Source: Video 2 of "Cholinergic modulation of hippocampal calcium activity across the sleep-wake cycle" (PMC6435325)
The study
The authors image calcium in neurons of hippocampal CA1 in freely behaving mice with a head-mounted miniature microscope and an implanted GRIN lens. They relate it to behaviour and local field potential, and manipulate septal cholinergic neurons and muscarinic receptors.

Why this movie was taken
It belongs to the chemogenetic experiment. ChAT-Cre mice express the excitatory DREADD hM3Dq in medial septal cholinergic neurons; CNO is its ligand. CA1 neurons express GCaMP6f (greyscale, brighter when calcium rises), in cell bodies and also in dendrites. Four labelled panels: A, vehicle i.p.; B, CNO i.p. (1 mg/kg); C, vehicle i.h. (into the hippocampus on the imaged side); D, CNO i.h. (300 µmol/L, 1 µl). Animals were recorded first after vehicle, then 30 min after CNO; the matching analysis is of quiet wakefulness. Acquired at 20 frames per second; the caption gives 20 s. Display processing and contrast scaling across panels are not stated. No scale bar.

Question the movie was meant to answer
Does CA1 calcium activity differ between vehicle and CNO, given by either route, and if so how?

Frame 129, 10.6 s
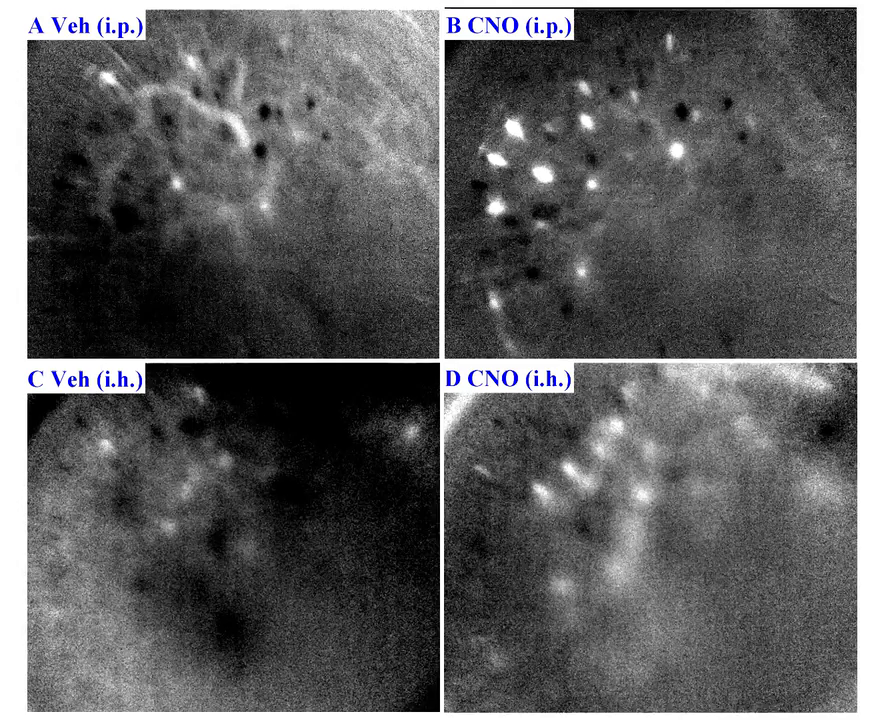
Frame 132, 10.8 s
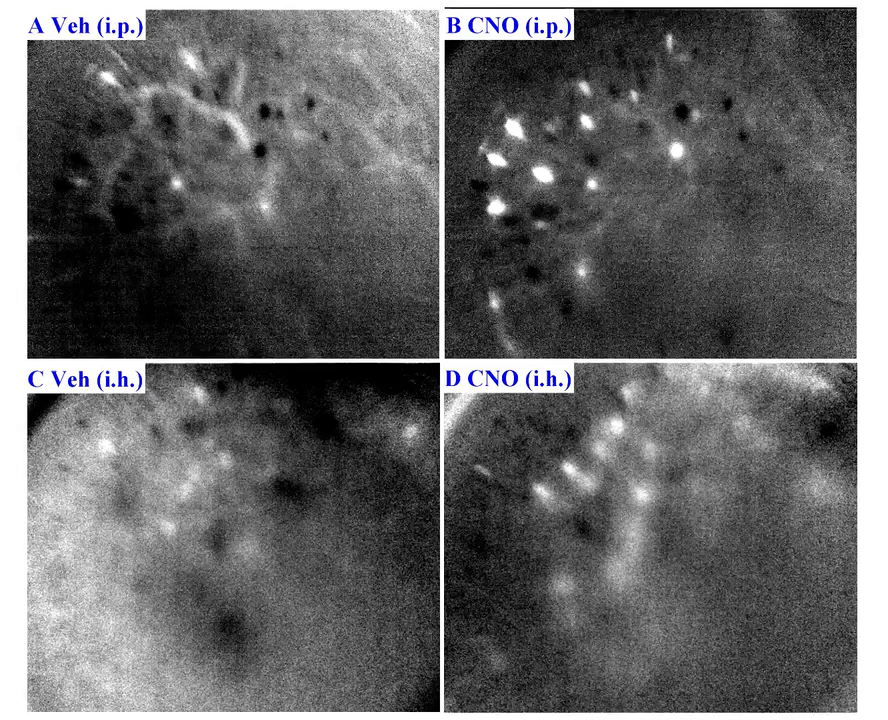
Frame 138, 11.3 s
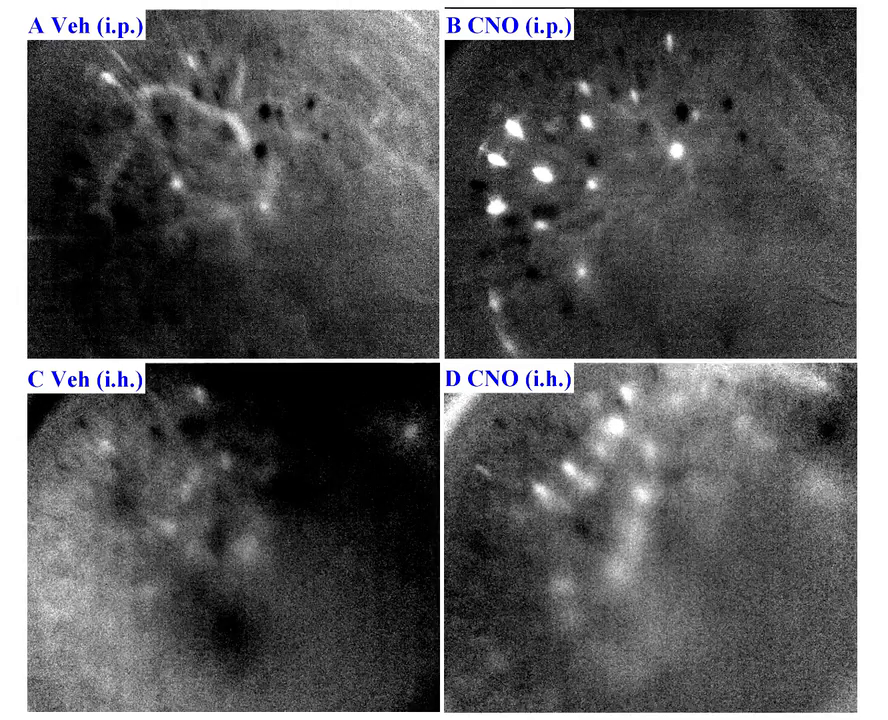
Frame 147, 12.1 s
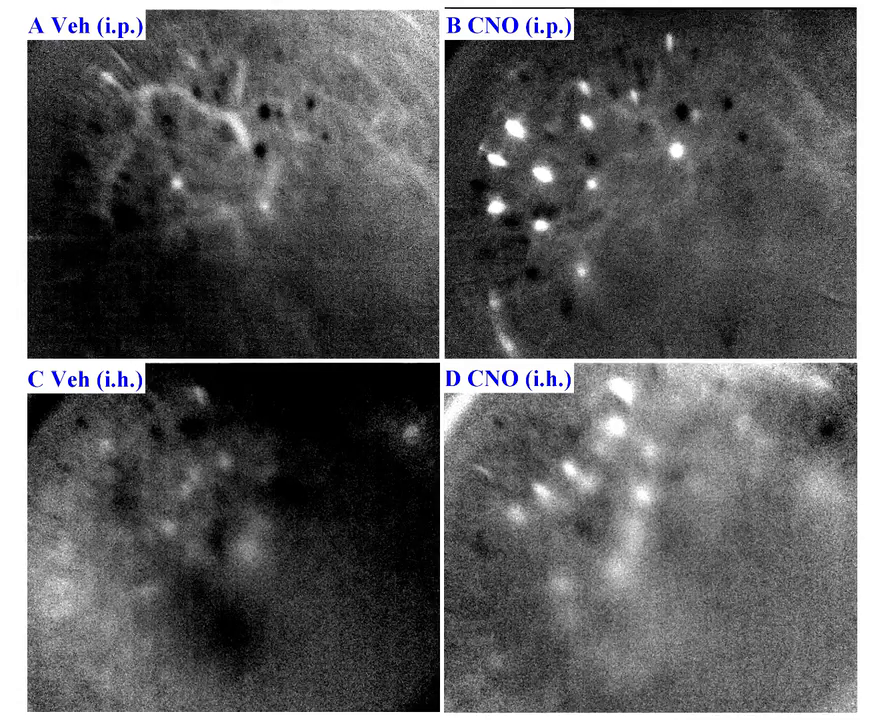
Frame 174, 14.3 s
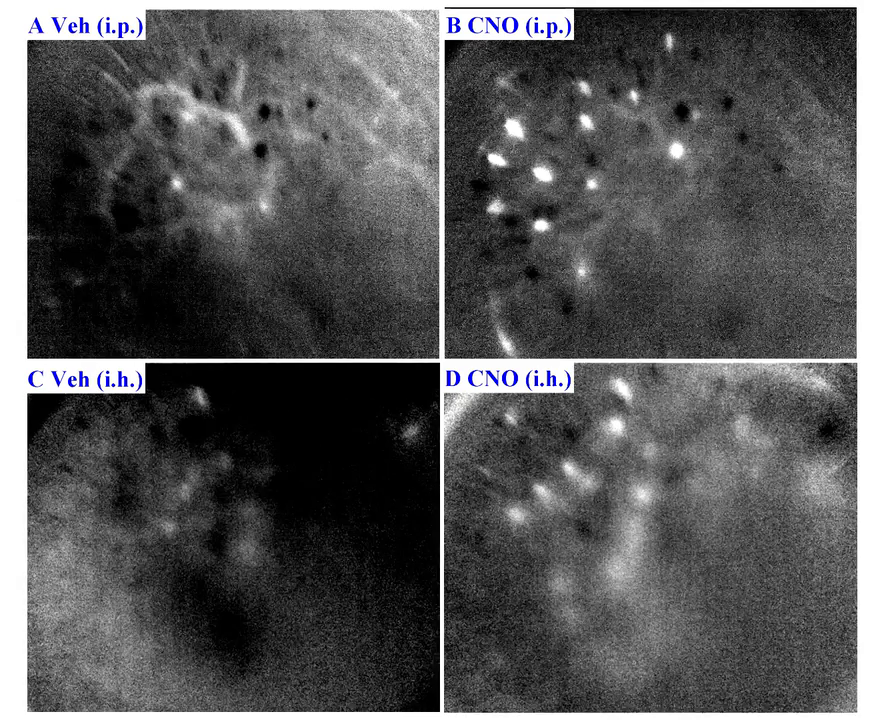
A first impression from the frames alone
A thin process holds calcium for many seconds after its neighbouring soma fades, with the bright part possibly moving along it. Seen: the lowest soma is bright at 8.3 to 9.1 s. A faint thin arc appears next to it at about 9.7 to 10.6 s, its farther part is brightest at about 12 s, and it stays visible past 16 s, with a faint trace at the end. Its long axis runs across the direction to the lens centre, unlike the somata stretched along that direction, so off-axis lens blur explains it poorly. The notes treated it as a separate source. Established: muscarinic Gq signalling can release calcium from IP3-sensitive stores as slow dendritic waves in CA1 pyramidal cells. Inference: a soma-to-process sequence over about 1 to 3 s would suit a store wave or a lasting dendritic plateau better than a back-propagating spike, which would invade within milliseconds. A separate cell, an astrocyte process or a passing axial shift remain possible.

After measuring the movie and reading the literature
Late glow beside a neuron is no wave
At one place in one mouse recording, a streak beside a hippocampal neuron lights up about one second after the cell's second burst and glows for many seconds, but its bright part brightens all at once rather than travelling, and it probably belongs to a separate, overlapping cell or dendrite.

What would settle the matter, tracing the process to a cell, cannot be done in this movie. Everything here rests on one process and one event.

The first reader saw a thin process beside the lowest neuron in the CNO (i.p.) field that stayed bright after the cell body faded, and wondered about a slow calcium wave from internal stores. The process is real. It appears after about 9 s, touches the cell body in projection, peaks at 13.9 s and still glows at the end, while static features nearby do not follow it.

The proposed movement is not there in the bright part. All points rise together: 0.04 s over 24 px, where artificial waves of 0.5 to 3 s were recovered to about 0.1 s. The dim neck starts 0.3-0.7 s earlier, but it is mixed with light from the cell body, so that stretch stays open. The process does shift sideways by 4-5 px, and its right flank peaks two seconds before its left, which suggests two overlapping structures or a focal change.

The link to the cell body is weak. Of two equally bright bursts only the second was followed by the spindle: 1.6 +- 1.0 levels after the first, 75.7 +- 9.3 after the second. A source about 140 px away switched on almost together with it, correlation 0.86. Over 12 panels of three movies, slow followers were no commoner among neighbours (30 of 2,232 pairs) than far apart (204 of 10,856); chance alone predicts about one such pair in this panel. The tilt is shared by all three measured sources of that corner. Slow, long events are ordinary in this data set, after vehicle too.

Against my reading: the neck looks continuous and its signal is not a simple mix of the two ends, and in this panel alone near pairs lag more often, 2 of 46 against 2 of 146. I therefore keep about 18% for a delayed, stationary event in a dendrite of the same cell, and 70% for a separate source.

The paper raises store release as a possible mechanism but analyses cell bodies and pooled neuropil; none of the figures opened, including Figure 3 and its four supplements, shows this process. Known muscarinic waves run toward the cell body; overlapping sources are a known feature of one-photon endoscopes.

The movie shows about four distinct images per second, so times are nominal. Cause, cell identity and any effect of CNO are untested.

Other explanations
1. Same cell, delayed stationary dendritic event (plateau or local store release): about 18%. For: apparent continuity, lag of about 1 s, unexplained neck signal. Against: no spindle response to the equal first burst, sideways shift. In CA3, dendritic plateaus are global and mostly synchronous with the soma (PMC13475495).
2. Outward travelling muscarinic/IP3 wave: about 3%. Against: 0.04 s over 24 px with a test that sees 0.5 s; described muscarinic waves run from apical trunk to soma (PMC7509450). For: earlier foot in the neck.
3. Focal or small axial motion revealing a source: about 7%. For: sideways shift of 4-5 px; static features do move up to 1.4 px and a small registered drift occurs after 13 s. Against: static features do not follow its brightness.
4. Astrocyte: about 2%. GCaMP6f used the neuron-preferring hSyn promoter; not excluded by image.
5. Display or compression artefact: under 1%; persists over more than 40 distinct images.
A back-propagating spike alone would not give a 1 s lag and 4-5 s rise (established knowledge).

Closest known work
Nearest: PMC5871355 (opened by passages; CNMF-E). Same: one-photon endoscope movies have strong spatial overlap and out-of-focus light, and dendrite segments pass through focus. Differs: a method paper, not this case. Left as new: only one more example, of no general weight.
PMC13475495 (opened by passages): CA3 two-photon soma and dendrites. Same: seconds-long dendritic events. Differs: global, mostly synchronous with soma, identified dendrites.
PMC7509450 (opened by passages): model of muscarinic CA1 waves citing Power and Sah 2002. Same: proposed mechanism. Differs: travels, and from trunk to soma.
PMC6428725 (opened by passages): CA1 interneuron dendrites in awake mice. Same: soma-dendrite dissociation in vivo. Differs: traced dendrites of interneurons.
Search openings only, not opened: PMC6861217, PMC11572977, PMC6974354, PMC12483510.

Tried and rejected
Front travelling along the bright part: rejected, with injected-wave control. Drift, focus or scaling as the whole cause: rejected. Orientation as a sign of a special structure: rejected. Pure two-source mix: fails in the neck; flanks suggest a third faint arc. Event kinetics did not settle the time base. First automatic pair search gave lag pairs in 10 of 12 panels (none in Veh i.p. or Veh i.h. of this movie) but included edge detections; the cleaned search with far pairs as control replaces it. It is still a timing test only and does not require contact or elongation. My first draft used mismatched soma onsets for the 2 s lag count; recounted with one detector.

